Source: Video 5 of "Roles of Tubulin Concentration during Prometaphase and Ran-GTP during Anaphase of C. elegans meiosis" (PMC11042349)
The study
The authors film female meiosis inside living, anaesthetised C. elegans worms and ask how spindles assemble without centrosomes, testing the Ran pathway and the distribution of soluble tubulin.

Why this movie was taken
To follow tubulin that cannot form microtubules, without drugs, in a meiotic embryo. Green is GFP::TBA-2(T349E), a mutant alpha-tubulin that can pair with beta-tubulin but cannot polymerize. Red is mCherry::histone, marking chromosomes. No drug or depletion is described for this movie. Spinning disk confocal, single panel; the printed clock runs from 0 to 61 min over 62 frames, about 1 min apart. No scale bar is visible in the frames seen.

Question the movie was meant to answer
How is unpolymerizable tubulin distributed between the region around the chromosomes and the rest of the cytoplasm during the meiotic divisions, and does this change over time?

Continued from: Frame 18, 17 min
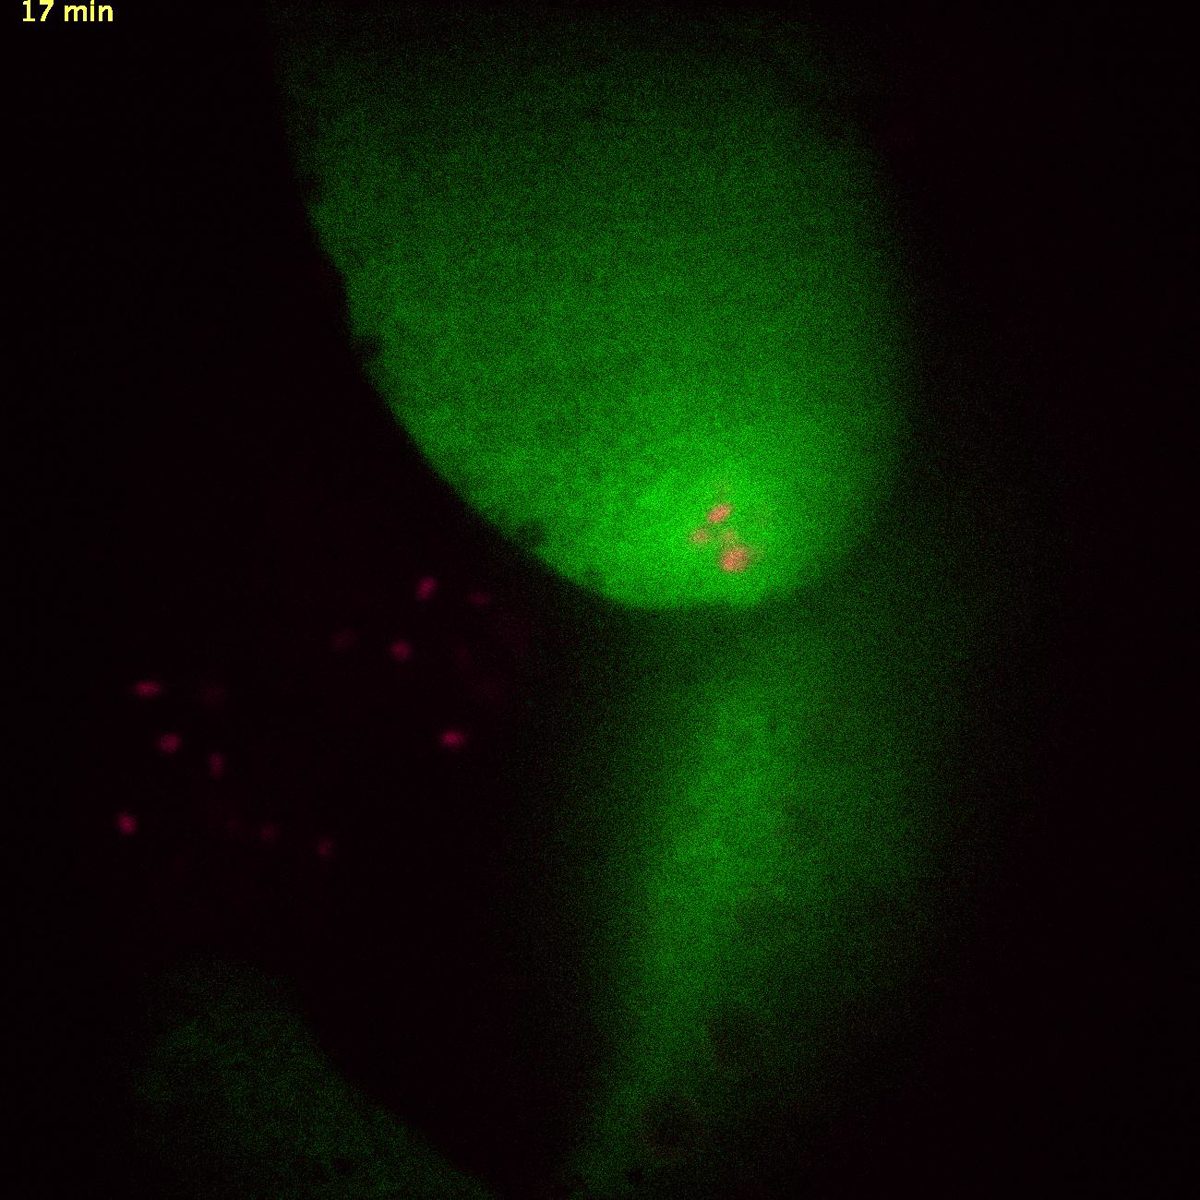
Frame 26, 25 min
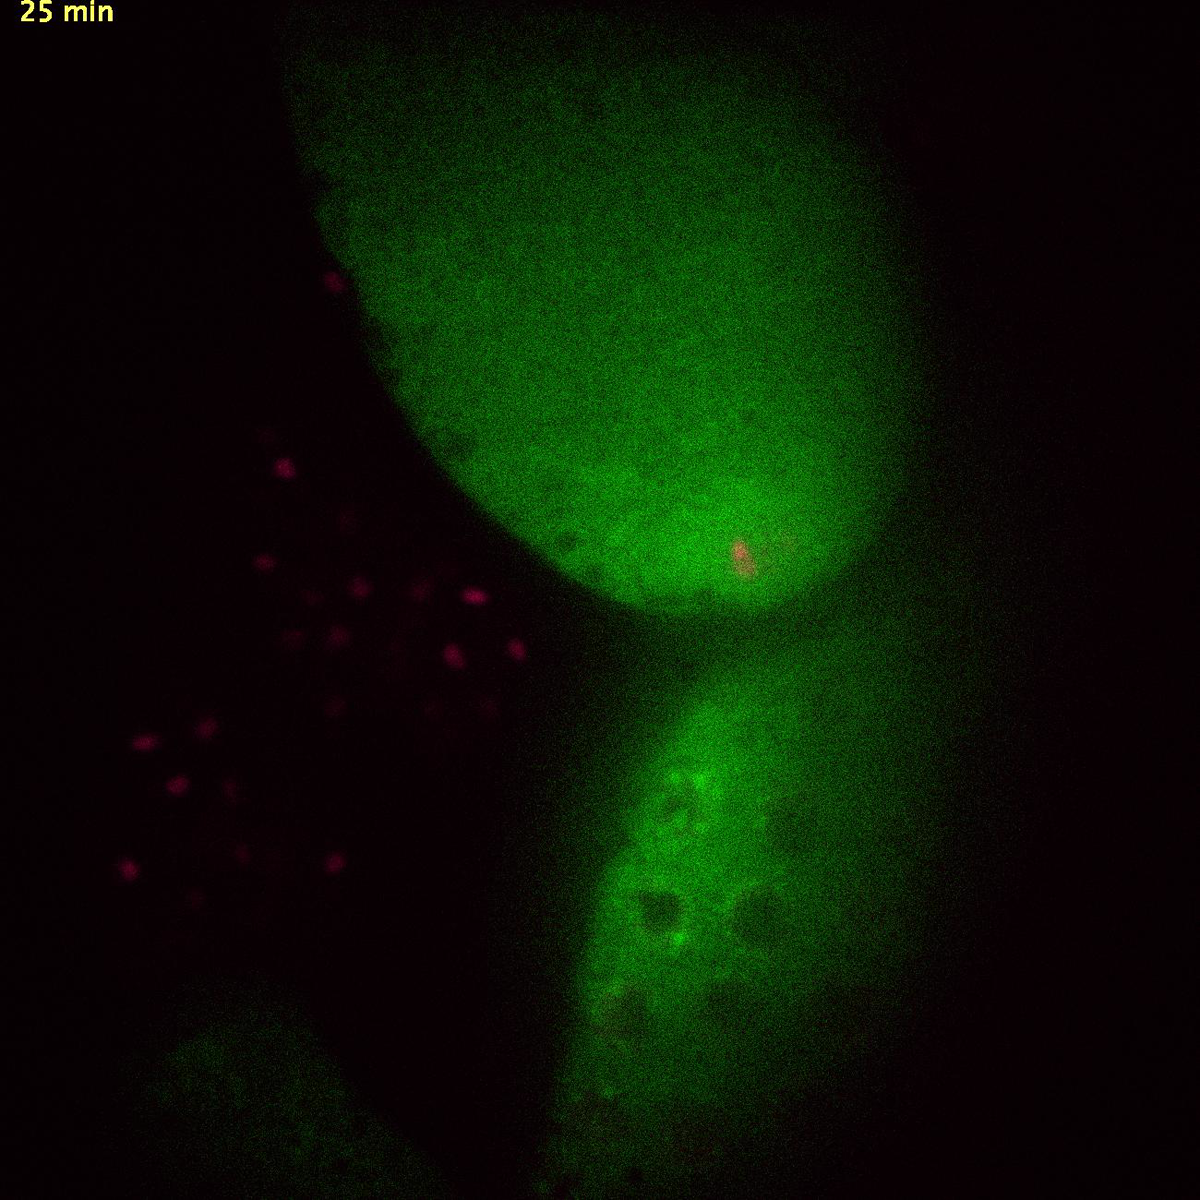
The embryo probably remains in meiosis I through most of this interval, and may be approaching anaphase at its end, though segregation is not demonstrated. From 18 to 22 min the chromosomes again show about five or six bodies in a loose rosette, so the tight cluster at 17 min was not lasting compaction and weakly supports rotation. At 24 min about seven bodies crowd together near the cortex, and a minute later one short bar remains sharp beside a faint patch. Spindle shortening or rotation could produce this, but the adjacent tissue and additional sperm sharpen over the same period, so a focus shift explains much of it.

Mutant tubulin stays about 1.7 times as bright around the chromosomes as further in through 22 min, without fibres, then falls to about 1.4 times by 25 min while the distant cytoplasm hardly changes, so bleaching is unlikely. At 16 min the zone stayed strong with the chromosomes equally out of focus, which suggests that soluble dimers are starting to disperse. In the germline arm next to the embryo, bright specks again dot the rims of tubulin-excluding nuclei, as they did around 13 min. Their perinuclear position fits germ granules, since P granules overlie clustered nuclear pores in pachytene germ cells [PMC12050070], but no granule marker is present.

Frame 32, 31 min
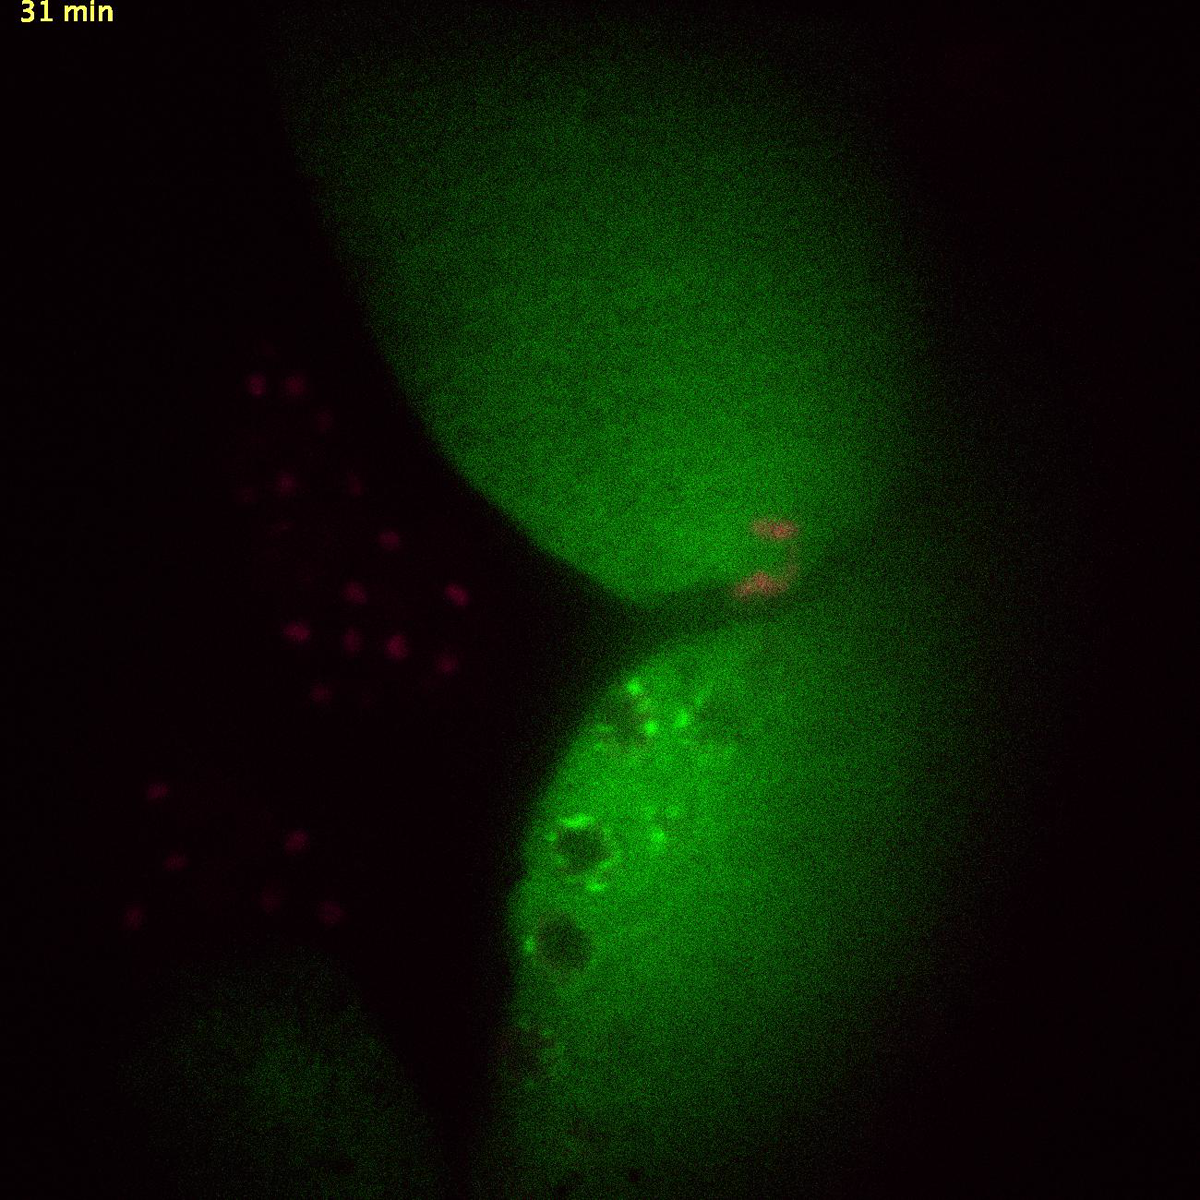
The embryo passes through anaphase I, with homologous chromosomes parting along an axis roughly perpendicular to the cortex. The short bar at 26 min gives way to a crossed cluster at 27 to 28 min, partly through a focus shift. From 29 min two parallel chromosome sets resolve and keep moving apart until 31 min, when the outer set lies against the cortex. That outer set is probably destined for the first polar body, though no extrusion is visible. In other C. elegans embryos, microtubules between the sets help push them apart; this nonpolymerizing tubulin cannot show them. Faint histone signal still links one side, either lagging chromatin or chromosomes partly out of plane.

Mutant tubulin is already weaker around the chromosomes at 26 min than it was in mid meiosis I, holds at that reduced level to about 30 min, and is barely distinguishable by 31 min. Most of the loss therefore precedes visible separation of the sets. In other C. elegans embryos sheet-like ER disperses at anaphase onset [PMC11288632], so loss of an enclosing envelope could let the soluble dimers spread. The cortical position and focus could also contribute, so the exact timing is suggestive rather than proven.

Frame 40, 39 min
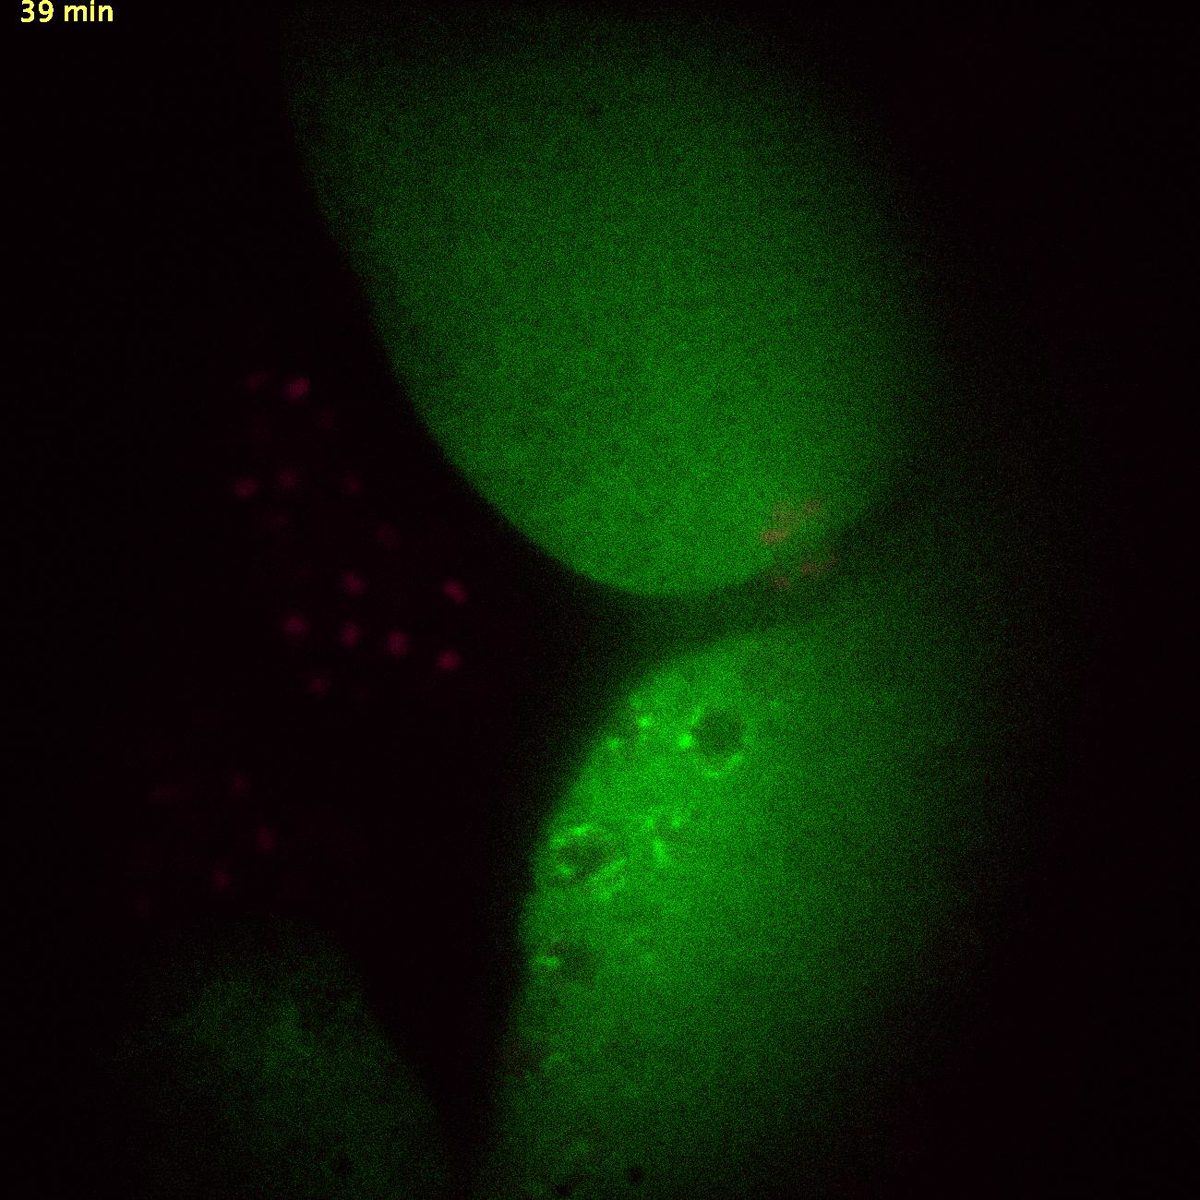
The embryo is most likely extruding its first polar body, using a brief wave of cortical contraction to cut off the outer chromosome set. From 32 to 34 min the cortex beside that set buckles and a small lobe bulges, while a shallow notch appears on the far flank. A tubulin-poor cleft then deepens between the two sets through 36 min. By 38 to 39 min the surface is smooth again, with the outer set lying at or just beyond its edge and the inner set inside. In other C. elegans embryos, actomyosin drives such furrowing; actin and membrane are unlabelled here, so complete scission is unproven.

The sets reach their widest spacing at about 34 to 36 min, then lie closer as the cortex relaxes. Recoil or preparation for meiosis II could explain this, although focus shifts by 38 min. The inner set now looks like several loose bodies. Mutant tubulin shows no clear enrichment around them, so a zone for meiosis II has not yet visibly formed.

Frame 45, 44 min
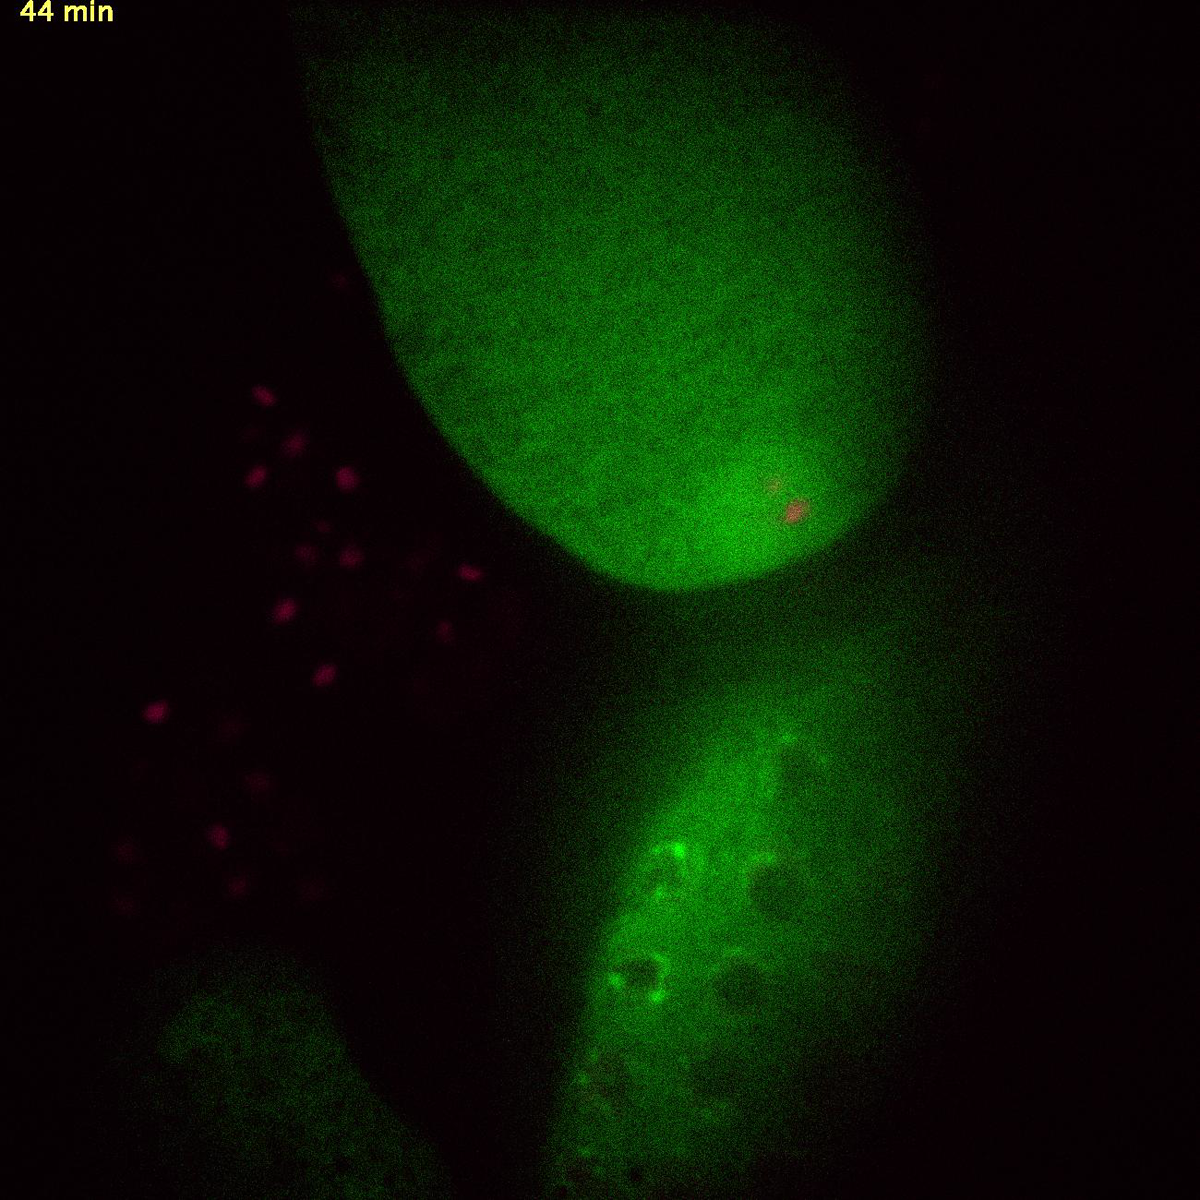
The embryo is probably entering meiosis II, rebuilding the zone rich in soluble tubulin around the chromosomes kept after the first division. The inner set stays inside the embryo, mostly as two visible bodies. A histone spot, probably the first polar body, reappears at the embryo's edge at 42 min and faintly at 43 min, well separated from the inner set, which supports successful extrusion.

Mutant tubulin is even around the inner set at 40 min, begins to brighten there at 41 to 42 min, and forms a clear, fibre-free oval by 43 to 44 min. The zone is obvious at 43 min even though the chromosomes are out of focus, so dimers fill a cytoplasmic volume around them. A focus shift at 44 min may exaggerate the final brightening, but not its onset. This recovery argues that bleaching did not cause the anaphase I fade. A cell-cycle-dependent rearrangement of ER could make room for soluble dimers: in other C. elegans embryos ER is sheet-like in metaphase I, disperses in anaphase I and becomes sheet-like again in metaphase II [PMC11288632]. No organelles are labelled here.

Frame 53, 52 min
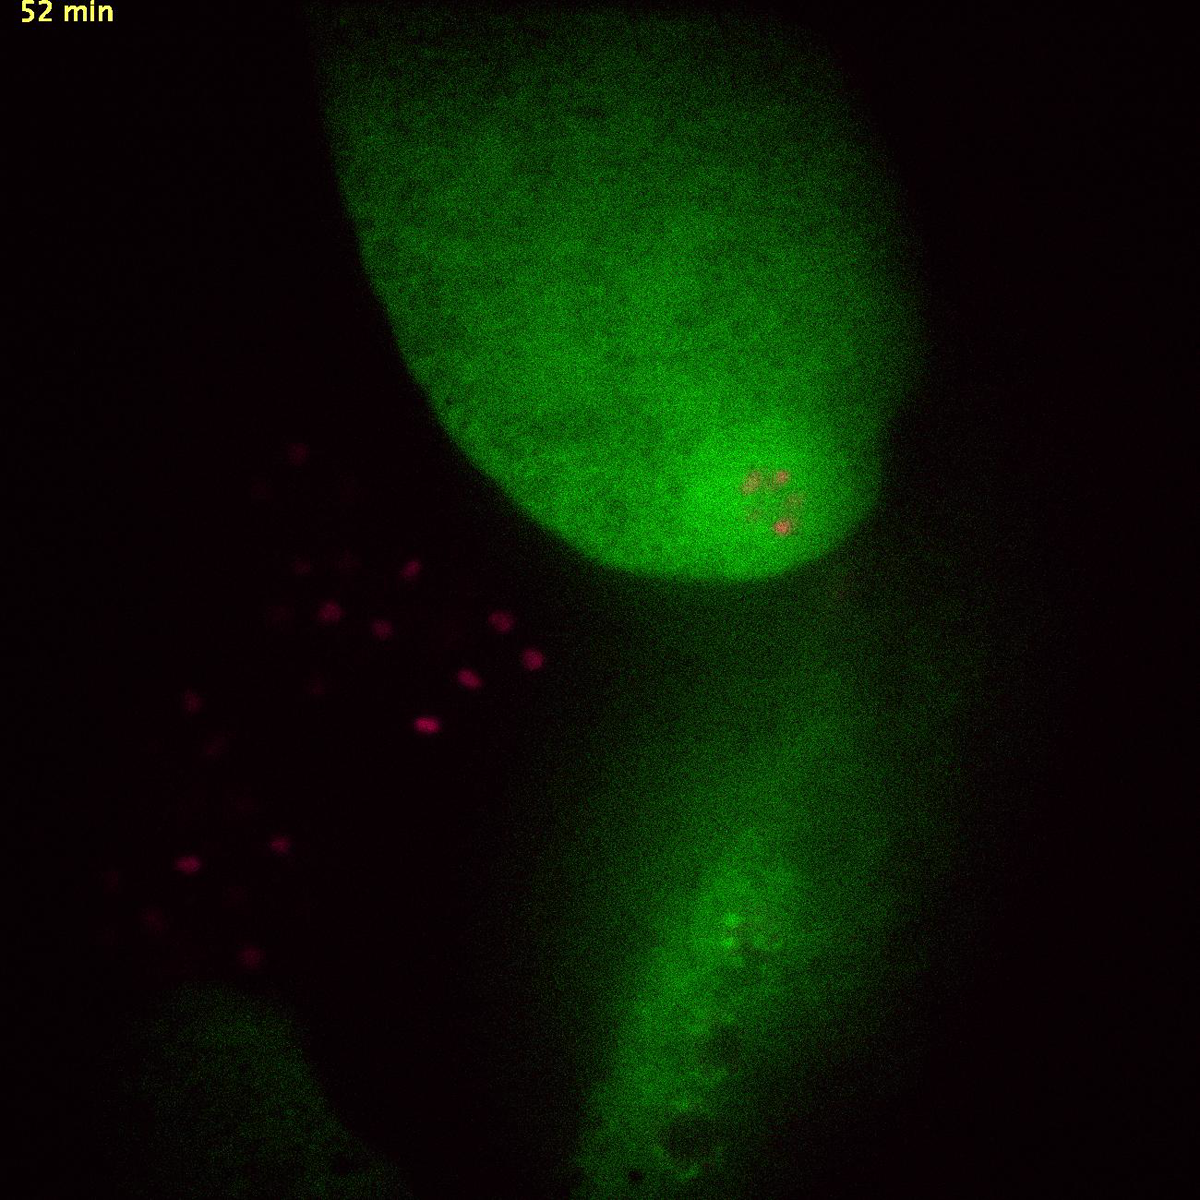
The embryo most likely holds its chromosomes in meiosis II before anaphase, with the soluble-tubulin zone maintained around them. The inner set appears as three or four bodies at 45 min, looks like two loose groups through 49 min, and becomes an open rosette of about five at 52 min. The groups never move steadily apart, so this is not segregation. Six sister-chromatid pairs turning or shifting in depth on a spindle could explain it, since sperm show that focus stays fairly stable after a jump at 44 to 45 min.

Mutant tubulin stays enriched in a fibre-free zone throughout, while the surrounding cytoplasm remains speckled with probable organelles. Its persistence after the focus jump strengthens the meiosis II recovery, and fits a volume that organelles are largely kept out of.

At 52 min the flank nearest the chromosomes becomes notched. Cortical contractility before anaphase II could cause this, but so could squeezing by surrounding tissue; one frame cannot decide.

